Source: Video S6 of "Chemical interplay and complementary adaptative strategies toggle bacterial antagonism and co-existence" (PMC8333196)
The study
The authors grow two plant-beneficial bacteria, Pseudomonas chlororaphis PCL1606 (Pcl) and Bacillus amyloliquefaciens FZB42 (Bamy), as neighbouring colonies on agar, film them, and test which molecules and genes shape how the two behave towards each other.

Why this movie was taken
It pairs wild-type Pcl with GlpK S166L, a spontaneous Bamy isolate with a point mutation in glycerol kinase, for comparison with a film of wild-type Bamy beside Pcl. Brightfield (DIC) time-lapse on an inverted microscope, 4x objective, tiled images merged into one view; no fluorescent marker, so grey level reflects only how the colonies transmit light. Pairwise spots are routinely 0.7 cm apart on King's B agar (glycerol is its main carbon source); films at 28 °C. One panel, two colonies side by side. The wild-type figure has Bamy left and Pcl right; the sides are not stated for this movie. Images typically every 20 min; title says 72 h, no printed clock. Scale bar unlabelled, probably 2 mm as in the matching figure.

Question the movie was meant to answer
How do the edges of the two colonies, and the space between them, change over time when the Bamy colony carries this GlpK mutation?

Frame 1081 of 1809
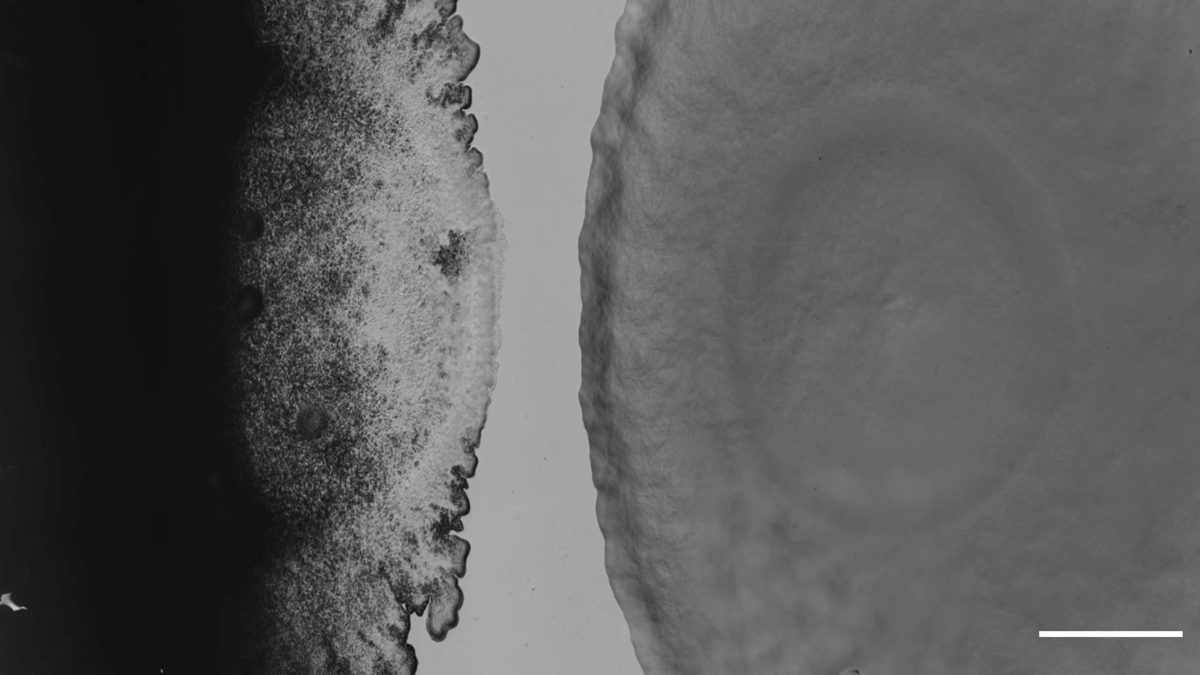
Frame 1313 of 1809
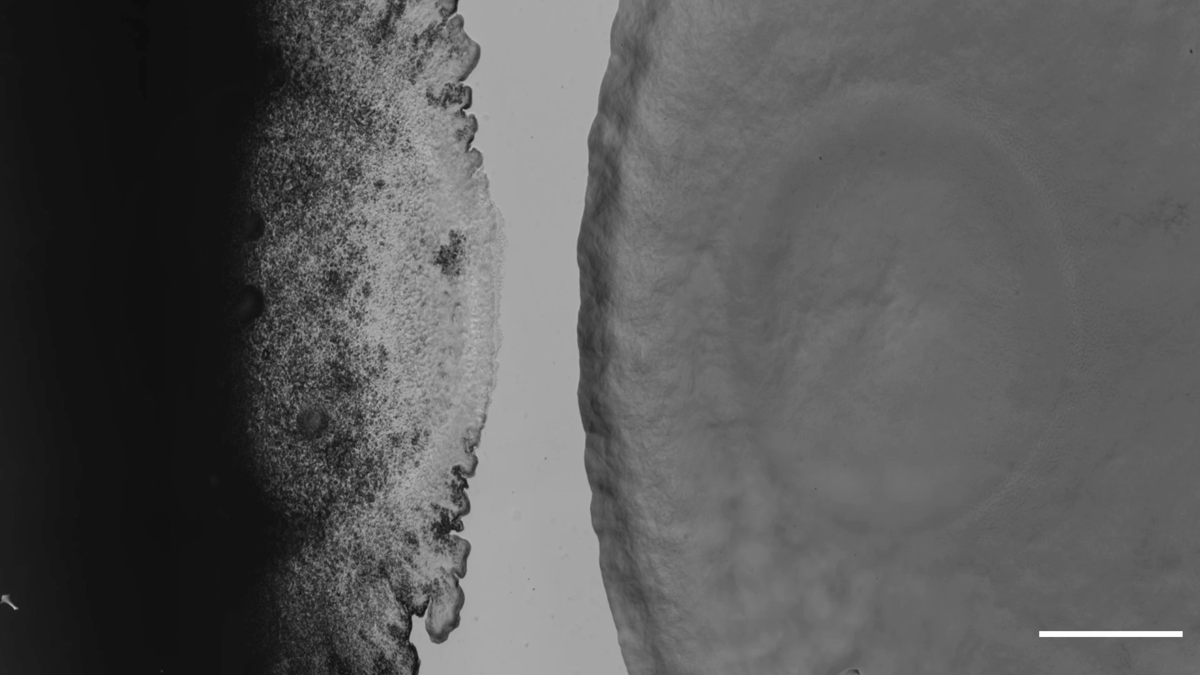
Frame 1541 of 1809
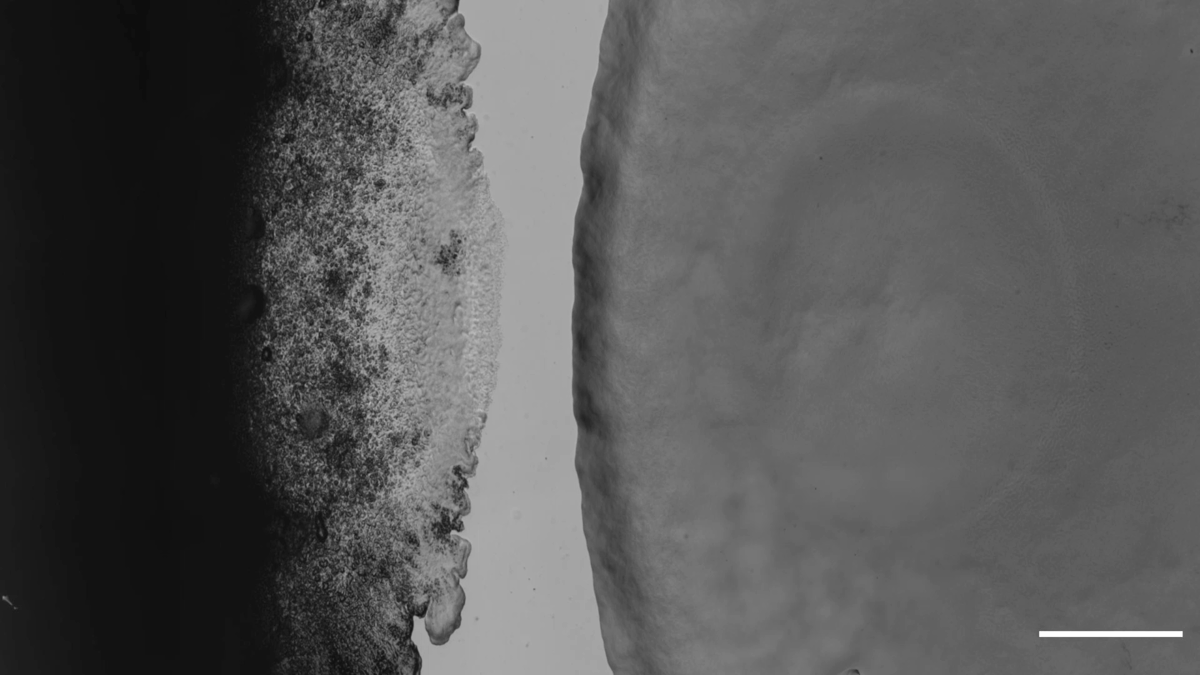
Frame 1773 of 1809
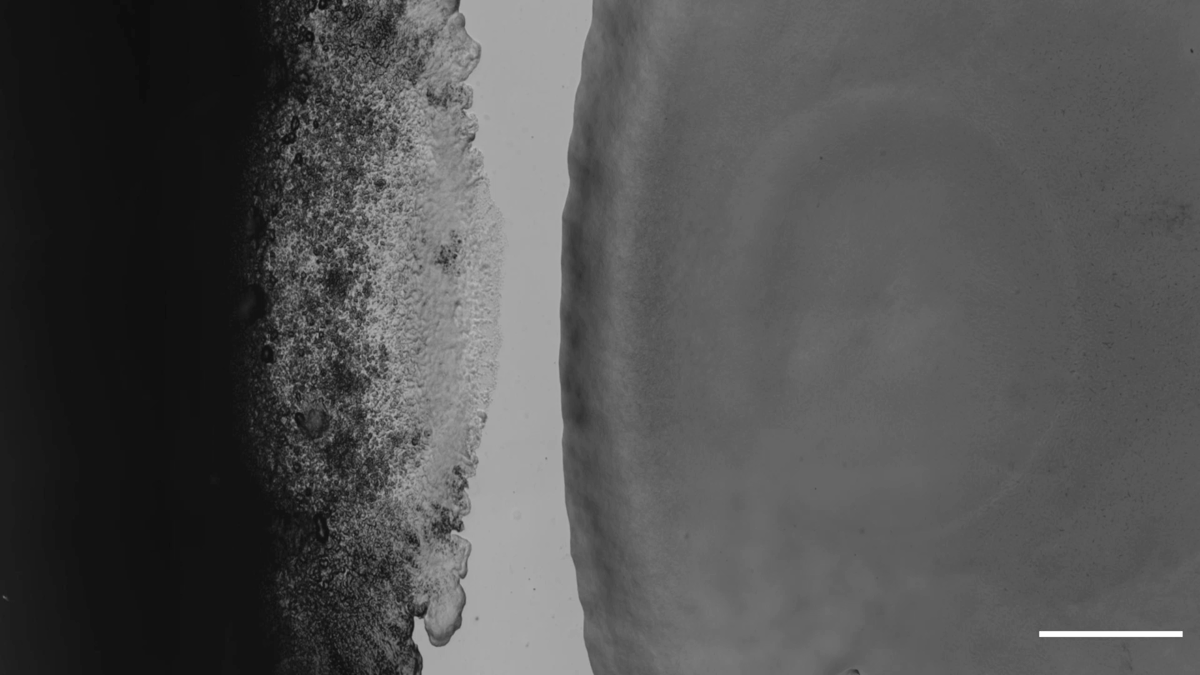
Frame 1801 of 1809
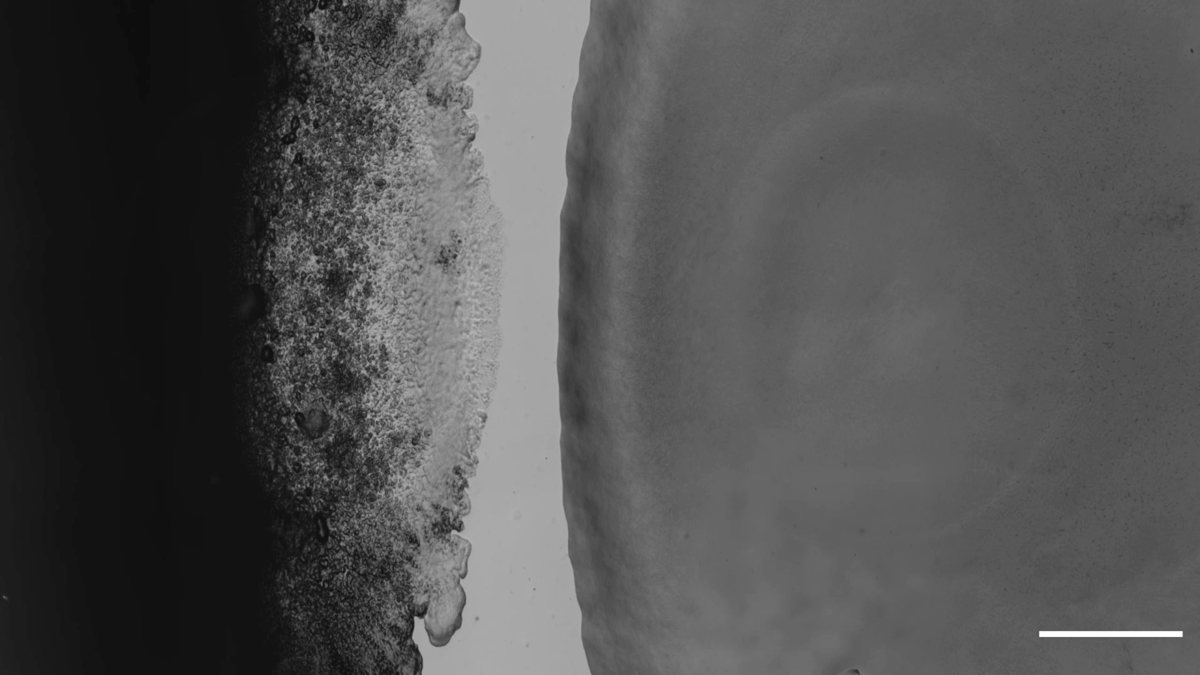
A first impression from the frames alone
Compact dark bodies arise late inside the thinned zone, possibly outgrowths of a tolerant subpopulation. Seen: a small sharp-edged dark body becomes recognisable beside the front around frames 1241-1313, where no comparable body is evident at 853-1139. It keeps its position and enlarges through 1801. A second dark lobe appears against the lower clump by about 1541-1597, and another small one near the upper front at about the same time. The general recovery of opacity in this zone is diffuse, whereas these are discrete, staggered in time and local. Established: compact papillae can form when a better-growing variant expands in a stressed lawn, and GlpK S166L was itself a spontaneous isolate. Inference: these may be second-step tolerant variants, germinated spores or survivors feeding on lysed neighbours. Matrix wrinkles, crystals or an original small clump regaining contrast are alternatives, since small specks lay nearby in the first frame.

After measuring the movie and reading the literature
Late dark-rimmed spots in a damaged colony zone
About 40 hours into a bacterial stand-off, a few small dark-rimmed spots appear one after another in the thinned part of the mutant Bacillus colony and slowly enlarge; they may be late regrowth like that reported for the normal strain, but folds in a coarsening colony explain some or many of them equally well.

The decisive tests cannot be run on this film: no live/dead signal, isolate, sequence or rechallenge, and no film of the mutant without Pseudomonas. Tolerance is therefore untested.

What is seen: the near side of the GlpK S166L colony thins, then late in the film slowly darkens again. Within this zone, dark-rimmed bodies with lighter cores appear at different times and enlarge. The first reader's central body, A, is absent at frames 1101-1181, forms at 1221-1261 (about 41-42 h at 20 min per image) and grows in place to 185 px. A lobe on the lower clump follows by about 1500, a group near the upper front from about 1400-1600, and a loop at the lower border from about 1300. Drift is under one pixel. The observation stands.

How special are they? The whole zone turns pebbly in the same hours. Against 200 random sites in it, 1 of 9 tracked bodies (A) outgrew every control; 6 of 9 passed the 95th percentile; two did not stand out. Only 4 of 9 began from almost nothing; five grew out of dark texture already present. A blind contrast-change map did not support the bodies at its strict threshold. The strong claim is thus about one body, with several probable companions.

What are they? In the wild-type film, three similar bodies are seen near the front and in the cleared zone; two grew from near nothing, from about 92 h and about 116 h, in or after the 90-120 h window in which the authors report small Bacillus colonies there. Local regrowth is therefore the best reading, at about 45%. Folding or coarsening of the lawn is close behind at about 40%: the loop reached 35 of its final 40 px by frame 1341 and then only thickened, and folds on Pcl colonies in other films give similar outlines. A as growth and C as a fold is quite possible. The plates of the mutant at 72 h in Fig. 5A show no visible microcolonies.

Calling them a tolerant subpopulation goes further than the evidence. One of the seven clones in the paper's table was not resistant, so even true microcolonies need not be tolerant. Late microcolonies in ageing Bacillus without a competitor are also known.

Verdict: observation confirmed; interpretation cannot be decided; at most a new instance, in one mutant film, of a behaviour this paper already reports in the wild type. Live/dead staining and picking of the bodies would settle it.

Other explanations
(1) Folds, blisters or general coarsening of the thinned lawn, about 40% for most bodies. For: C's kinetics, random sites that also darken and enlarge, precursor texture at 5 of 9 sites, rim and clump locations, folds and ring-like objects on Pcl colonies in S3/S4 that give similar outlines. Against: A, and the free-standing growing bodies in the nearly cleared zone of S1.
(2) Crystals, droplets or bubbles, about 7%. For: bright core, dark rim; S1 has a bright-cored object that stops at about 45 px. Against: slow sustained enlargement, lobed shapes.
(3) Old inoculum clumps regaining contrast, about 6%. For: B touches the large clump. Against: no clump at A or most D sites in frame 21.
(4) Drift, focus or compression, about 1%: a check.
(5) A contaminant or Pcl cells growing there, about 1%; brightfield cannot exclude it.

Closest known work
Nearest, PMC8333196 (source, opened): spontaneous Bamy microcolonies in the zone inhibited by Pcl. Same: species, competitor, medium, late discrete growth. Differs: wild-type parent, 90-144 h, cleared halo. Left as new: only that rimmed bodies also appear in one GlpK S166L film from about 41 h, in a partly thinned lawn.
PMC6722413 (opened in passages): ageing B. subtilis colonies produce microcolonies of redividing mutants, possibly fed by dead siblings. Differs: no competitor, days to weeks.
PMC5180123 and PMC6478825: search summaries only, Bacillus-Pseudomonas antagonism; the summaries mention no late bodies.
Wrinkling at sites of local cell death is recalled as a lead for the fold rival; that paper was not found.

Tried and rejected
Drift: rejected. Frame-21 clumps: rejected for A and most D, plausible for B. Random-site control: came out against a broad claim; only A exceeds all 200 sites, and D4 and E are not distinguishable by area. Blind contrast-change map: 22 darkened versus 7 brightened patches at 3.5 robust s.d., but 1 versus 0 at 5 s.d.; the earlier-interval null, run only at 5 s.d., gave 3 versus 0, so this map does not support the bodies. Fixed-threshold areas are inflated by general darkening; relative-contrast areas replaced them. S1 front body after frame 338 merges with the front and is unusable. Static S1 object at (439,333): plateaus near 45 px, rejected as a clone. Component counts (3-6 rising to 17) include old clumps and texture.

